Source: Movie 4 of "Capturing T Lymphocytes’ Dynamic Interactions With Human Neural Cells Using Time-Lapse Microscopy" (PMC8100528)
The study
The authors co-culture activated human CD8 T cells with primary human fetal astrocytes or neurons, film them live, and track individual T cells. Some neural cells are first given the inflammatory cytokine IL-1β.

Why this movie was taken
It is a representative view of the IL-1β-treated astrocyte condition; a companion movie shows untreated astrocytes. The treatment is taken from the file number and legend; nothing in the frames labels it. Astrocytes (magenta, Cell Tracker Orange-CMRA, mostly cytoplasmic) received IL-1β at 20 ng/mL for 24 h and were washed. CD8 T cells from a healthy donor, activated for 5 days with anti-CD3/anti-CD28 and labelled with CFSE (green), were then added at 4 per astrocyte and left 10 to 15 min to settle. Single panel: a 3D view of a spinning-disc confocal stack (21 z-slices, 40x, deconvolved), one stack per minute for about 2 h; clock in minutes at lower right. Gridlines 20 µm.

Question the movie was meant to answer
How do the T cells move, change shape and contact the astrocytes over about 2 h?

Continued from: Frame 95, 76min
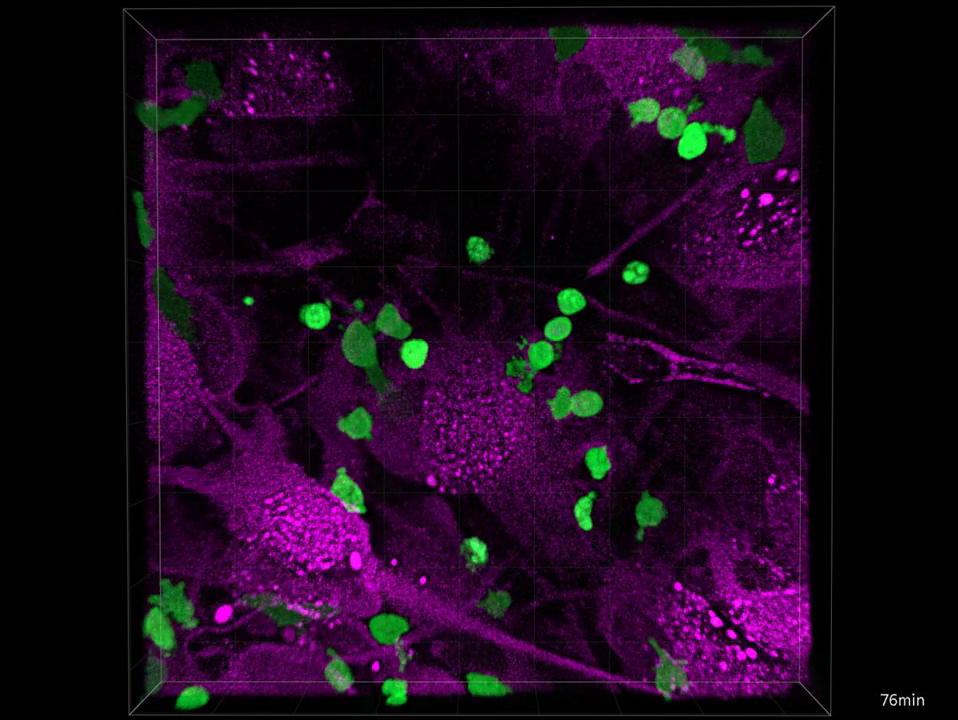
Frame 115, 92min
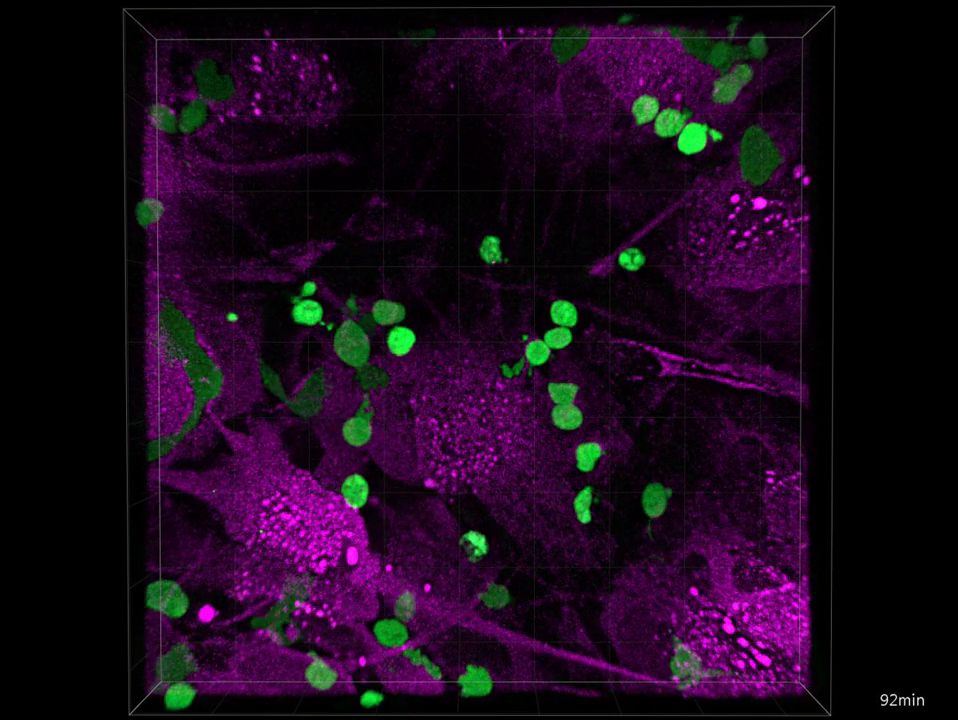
The T cells flatten most strongly around the astrocyte at the field edge, beside the bright astrocyte. From 79 to 84 min dim CFSE patches there enlarge and join, and by 92 min they form a curved band some 40 µm long around the soma. More than one spread cell is likely. Another thin T cell comes off that band from 88 min and reaches a forked front toward the central astrocyte. Such thinning fits adhesive spreading along or beneath the soma, although this view cannot resolve depth.

Another dim T cell probably crosses the astrocyte soma nearest the far-edge group between 82 and 87 min, since signal overlies its granules only briefly at 84 min. The large T cell's foot broadens at 79 min, then withdraws; the dim patch near its end at 92 min could be renewed spreading or a second cell.

The dumbbell rounds by about 79 min, and its overlap with the bright soma shrinks to about 2-5 µm², so it is letting go of most of its contact without leaving. A chain pair pivots nearly 90° without separating. The retracted process tip holds still and swells into a bulb, while the long process it left thins and fades.

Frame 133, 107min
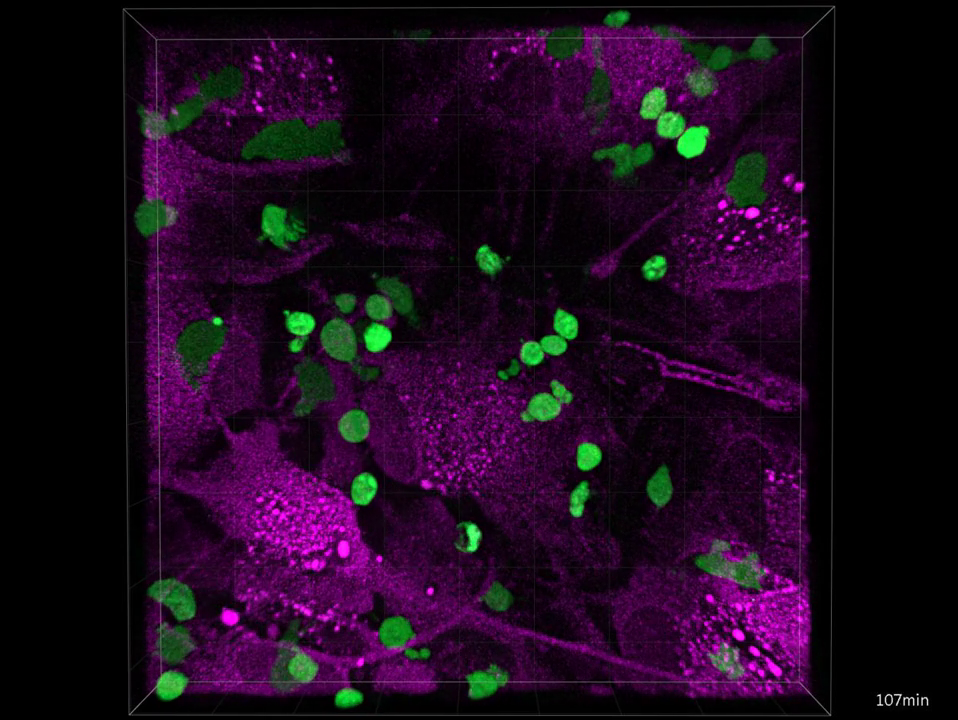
The T cells now include fast cruisers that pass the anchored cells without stopping. One bright, ragged T cell, if the same cell throughout, enters at the field edge at 93 min and follows the bright astrocyte's long process. It skirts the central astrocyte at 98-99 min, brushes the large T cell and a bead-shedding neighbour at 100-102 min, and is well beyond them by 104 min. That is about 170 µm of path at roughly 15 µm/min, fitting amoeboid crawling with weak, quickly released adhesion. Its neighbours barely shift, so bulk flow is unlikely.

The band around the field-edge astrocyte breaks up by 97 min: one T cell crawls off some 60 µm while another compacts in place, confirming several cells and reversible spreading. Dim CFSE enters the bright soma's granules by 95 min and emerges on the opposite flank by 97 min, a transit of roughly 35 µm in 3 min.

A tailed T cell reaches the far-edge trio by 104 min. The dumbbell, now a smooth round cell, only abuts the bright soma, its overlap almost gone by 100-104 min. The crescent-shaped T cell stays hollow and barely moves. The long glial process fades until it is hard to trace.

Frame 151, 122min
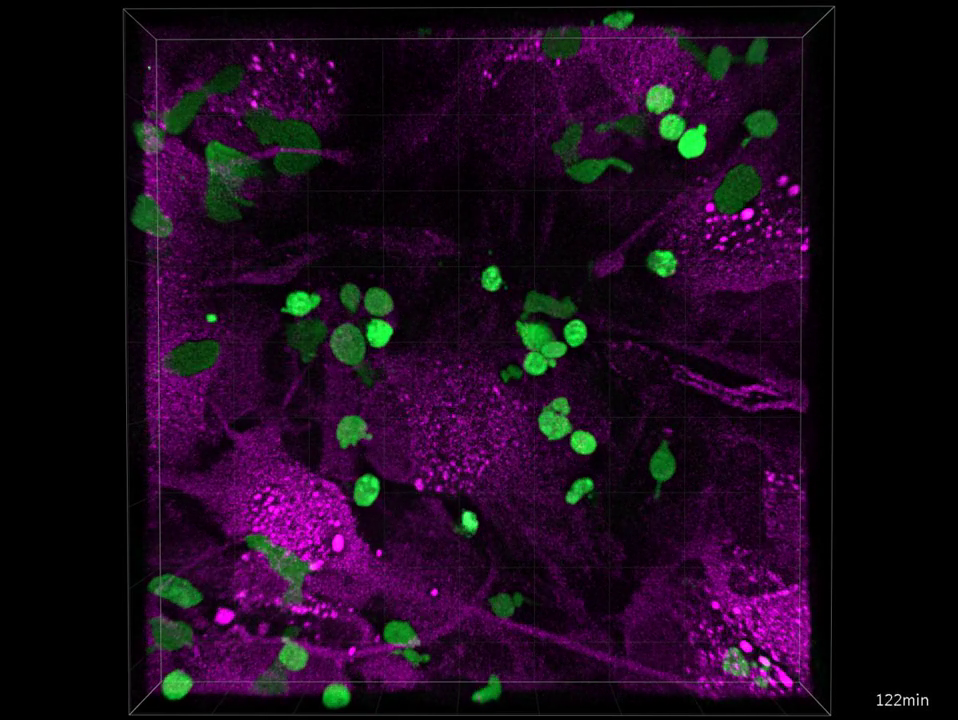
The T cells show that fast crawling and contact can be consecutive states of one cell. A bright, ragged T cell appears at an astrocyte margin at 115 min, reaches the lower chain cells at 118 min, then turns to the chain group beside the retracted process tip by 120 min, about 70 µm of path at roughly 14 µm/min. It is still lodged there at 122 min, so fast cruisers do not always pass anchored cells. A dimmer cell leaves the cluster beside the central astrocyte and reaches the same group more slowly, at 2-3 µm/min. T-cell adhesion, local chemokine or chance could each explain this convergence.

Lower in the chain, one T cell leaves its partner and touches another. A long-round cell beside the central astrocyte pushes out a ragged edge from 120 min, so stillness was not loss of motility. A tailed T cell reaches the bright soma's lower flank at 119 min, pushes its front among the granules at 120 min, then turns and lies along that flank by 122 min: a probe rather than a crossing. The dumbbell ends as a round cell parted from the bright soma by about 2 µm, so its long hold has ended or thinned below view. The hollow T cell looks smaller and condensed, still consistent with injury. Astrocyte somata persist, but the long process can no longer be traced and a spindle-shaped glial cell's bright cytoplasm has drawn away from its nucleus.

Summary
Activated CD8 T cells search an astrocyte layer by switching individually between crawling, probing and anchoring. Actin-driven protrusion and myosin contraction probably power the crawling, and integrin grip probably provides the anchoring. Over the first 9 min, T cells arrived, met partners and spread across astrocyte processes. From 14 to 50 min, some crawled and traded contacts while the dumbbell cell held one soma and widened its contact there. From 51 to 60 min, dim T cells entered that soma and at least one crossed it; similar transits appeared at about 84 and 95-97 min, and a partial entry at 120 min. Spreading around the field-edge astrocyte peaked near 92 min and reversed by 97 min. Fast cells then passed anchored ones (93-104 min) or lodged among them (115-122 min). By 122 min about 50 T cells occupied the field, against about 20 at the start, many of them rounded.

Astrocyte somata largely stayed in place, but the layer was not passive. The bright astrocyte drew in its arms from about 20 min, one process tip sprang back at 67-68 min, and the long process it had met faded from about 84 min and was lost by the end. Fragmenting and hollow T cells suggest some death.

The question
The movie answers this partly. It shows clearly that T-cell motion is mixed and reversible: crawling at roughly 3-15 µm/min, pausing, and anchoring for well over an hour. Shapes range from round to tailed, ragged or thinly spread (0, 9, 39 and 92 min). Contacts with astrocytes include brief touches (4-7 min), lasting holds (the dumbbell, from 0 until its overlap is lost at about 104 min) and soma crossings (51-60 min); T cells also contact one another. The dumbbell's change from a broad foot to a round cell resembles the "poking" and "round" long-contact behaviours described for these co-cultures (PMC10513376). The movie does not settle whether crossings run over or under the soma, whether integrins hold the anchored cells, or whether contact involves antigen recognition. IL-1β-treated human astrocytes widely express ICAM-1 (PMC9434874), so integrin grip is plausible. The untreated companion also shows crawling, rounding, dim T cells lying in gaps of CMRA signal and glial remodelling, so this one field does not show an IL-1β effect.

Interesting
1. T cells that overlie somata look dim and flat with astrocyte granules visible through them (53-60, 122 min), whereas cells in gaps are often bright and round. CMRA signal drops by about 10-25% where dim cells cross the bright soma at 51-58 min but not where bright cells cover the far-edge soma at 5-10 min, so the dim cells may squeeze beneath or into astrocytes. Confidence is moderate, because the 95 min crossing barely lowered CMRA and depth is not resolved. Orthogonal slices with an astrocyte membrane marker would test this.

2. An astrocyte process beside a T-cell group releases suddenly: it met the long process from 0 to 67 min, ends freely at 68 min just after a T cell spreads over the junction, and carries a bulb by about 92 min. T-cell traction, glial contraction, IL-1β or phototoxicity could cause this. Release is certain; its cause is not. The bright astrocyte's arms and processes in the untreated companion also shorten, which argues against an IL-1β-specific effect. Imaging without T cells, or with myosin-inhibited T cells, would help.

3. T cells in the chain become smooth, round and closely apposed (76, 122 min). LFA-1/ICAM-1 adhesion between activated T cells could hold them, with waning motility. Confidence is low to moderate, since rounding may reflect light stress. LFA-1 blockade, a viability dye and sparser imaging could separate these.

